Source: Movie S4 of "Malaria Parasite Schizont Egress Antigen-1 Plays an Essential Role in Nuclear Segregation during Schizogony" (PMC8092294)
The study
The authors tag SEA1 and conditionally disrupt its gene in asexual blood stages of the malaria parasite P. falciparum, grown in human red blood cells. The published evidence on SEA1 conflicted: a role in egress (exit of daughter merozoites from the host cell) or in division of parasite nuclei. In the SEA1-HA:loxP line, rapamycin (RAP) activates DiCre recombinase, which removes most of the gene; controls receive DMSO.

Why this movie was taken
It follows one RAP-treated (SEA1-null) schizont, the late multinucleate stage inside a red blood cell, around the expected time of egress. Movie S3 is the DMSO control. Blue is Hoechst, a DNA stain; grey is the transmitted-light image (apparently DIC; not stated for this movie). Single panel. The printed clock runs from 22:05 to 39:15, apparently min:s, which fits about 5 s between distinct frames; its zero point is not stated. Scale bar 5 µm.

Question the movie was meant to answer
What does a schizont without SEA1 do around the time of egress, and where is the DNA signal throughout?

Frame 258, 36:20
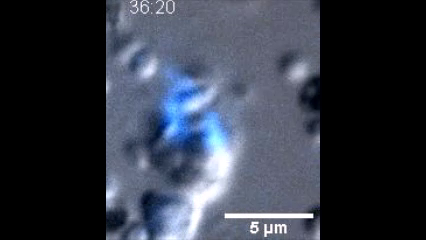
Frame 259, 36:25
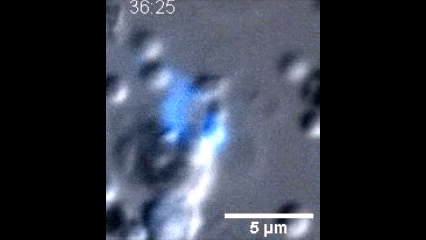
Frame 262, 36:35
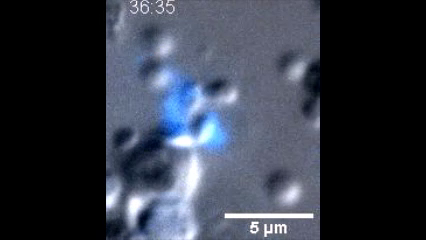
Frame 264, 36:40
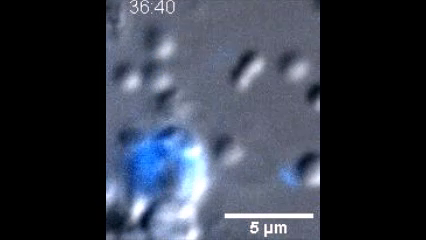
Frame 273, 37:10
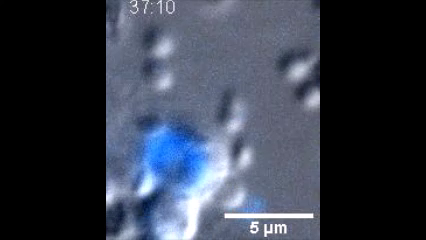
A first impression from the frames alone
The cell opens and sheds merozoite-sized bodies, but its DNA leaves as one undivided mass. Seen: the outline is closed at 36:15 and broken by 36:20. Every refreshed Hoechst layer from 36:40 to 39:10 shows one connected horseshoe or ring on the remnant, while most bodies nearby lack clear Hoechst. Known: a nuclear-division defect and an egress block predict different outcomes. Inference: membrane opening and body shedding are uncoupled from DNA distribution. It is one cell, and some of the bodies were drifting before rupture.

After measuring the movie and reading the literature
Mutant parasite bursts but keeps its DNA together
One malaria parasite lacking SEA1 bursts its host cell and small bodies drift off, but nearly all of its detectable DNA stays in one clump on the leftover body, as the authors already report.

A malaria schizont should break open and scatter daughter merozoites, each with its own nucleus, leaving a small residual body. The first reader noticed that this SEA1-null schizont breaks open while its DNA stays together.

The key tests for the wider claim cannot be run here. With one RAP cell and one DMSO cell under Hoechst, no z-stack, no membrane marker and no PKG inhibitor, the movie cannot show that the mass is one nucleus, that the bodies lack nuclei, or that rupture is regulated.

What is seen holds, with a correction. The cell is closed at 36:15 and broken at 36:20. Hoechst is renewed only about every 25 s, so the blue in frames 258-263 is a pre-rupture picture on a ruptured cell. From frame 264, all seven fresh layers show a C-shaped or ring-like mass on the remnant. Its area is 10.2-14.1 um2, against 9.4-11.1 before rupture. In the DMSO cell the largest patch falls from 10.3-13.9 um2 to 2 and then 0 as merozoites scatter.

Several measurements weaken the reader's version. The share of signal in one patch is 94.5-100 %, but the control reads 85.7-100 % too at a low threshold. The mass splits in two at a high threshold at 301. Focus counts overlap after matched blurring, 1-2 against 2-4 before rupture. Two to five free bodies were there before rupture, against five to eight after, and most control merozoites are also Hoechst-negative. So the bodies cannot be called anucleate from this movie. A small free Hoechst spot carries 3-5 % of the signal.

The best explanation is that unpackaged nuclei stay round the food vacuole while the membranes rupture. 'Undivided' goes too far: electron microscopy of other SEA1-null schizonts shows several enveloped nuclei packed beside hemozoin. Nor does the DNA 'leave'. Regulated egress, rather than lysis, is supported by the paper's populations (released processed SERA5, egress about 90 % of control) and not by this cell.

None of it is new. The Movie S4 legend says 'producing an enlarged residual body that contains DNA'. The Results measure residual bodies about 1.8 times wider, figures count DAPI-negative merozoites, and the Discussion concludes that segmentation is not required for egress. PfMOP and PfCINCH losses showed rupture despite failed segmentation earlier, and PfNDC80 loss showed egress of nucleus-free merozoites later. What remains is technical: the stale Hoechst layer, and an apparent slip in the paper's movie citation.

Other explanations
1) One truly undivided nucleus: about 4 %. For: smooth horseshoe. Against: several enveloped nuclei in EM of other SEA1-null schizonts. Untestable in this movie. 2) Simple lysis rather than regulated egress: about 6 % for this cell. For: one cell, no inhibitor. Against, from populations: processed SERA5 released and egress about 90 % of control. Untestable in this movie. 3) Bodies come from neighbours or are debris: likely for some, as 2-5 were present before rupture. It does not affect the DNA retention. 4) Stale Hoechst overlay: true for 258-263, rejected for 264-311 because seven fresh layers agree. 5) Missed dye in moving or defocused merozoites: real, seen in the control. It removes 'bodies lack DNA' as evidence and could inflate the control's loss of signal, but cannot create the retained mass in S4.

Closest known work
Nearest: PMC8092294, the source (opened): same cell, same observation, same conclusion; nothing biological is left as new. PMC11237077 (opened): PfNDC80 loss; live Hoechst and DIC show egress with akaryotic merozoites and naked nuclei. Same uncoupling, other gene. PMC6522492 (opened): PfCINCH loss; proper segmentation not a prerequisite for egress; daughters stay on the residual body but are multinucleate. PMC4853479 (opened): PfMOP knockdown; ruptures with similar timing, multinucleated agglomerate. PMC5472185 (PfCyc1; search abstract only): required for efficient cytokinesis.

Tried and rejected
Two blue patches at 36:20-36:35 as DNA splitting: rejected, stale layer. DNA per released body: unusable, control bodies are mostly Hoechst-negative too and DIC and Hoechst are offset in time. Share of signal in one patch: does not discriminate from DMSO, replaced by retained area. Focus count: ranges overlap after blurring, kept only as weak support. Hoechst rise at rupture: dropped for clipping.

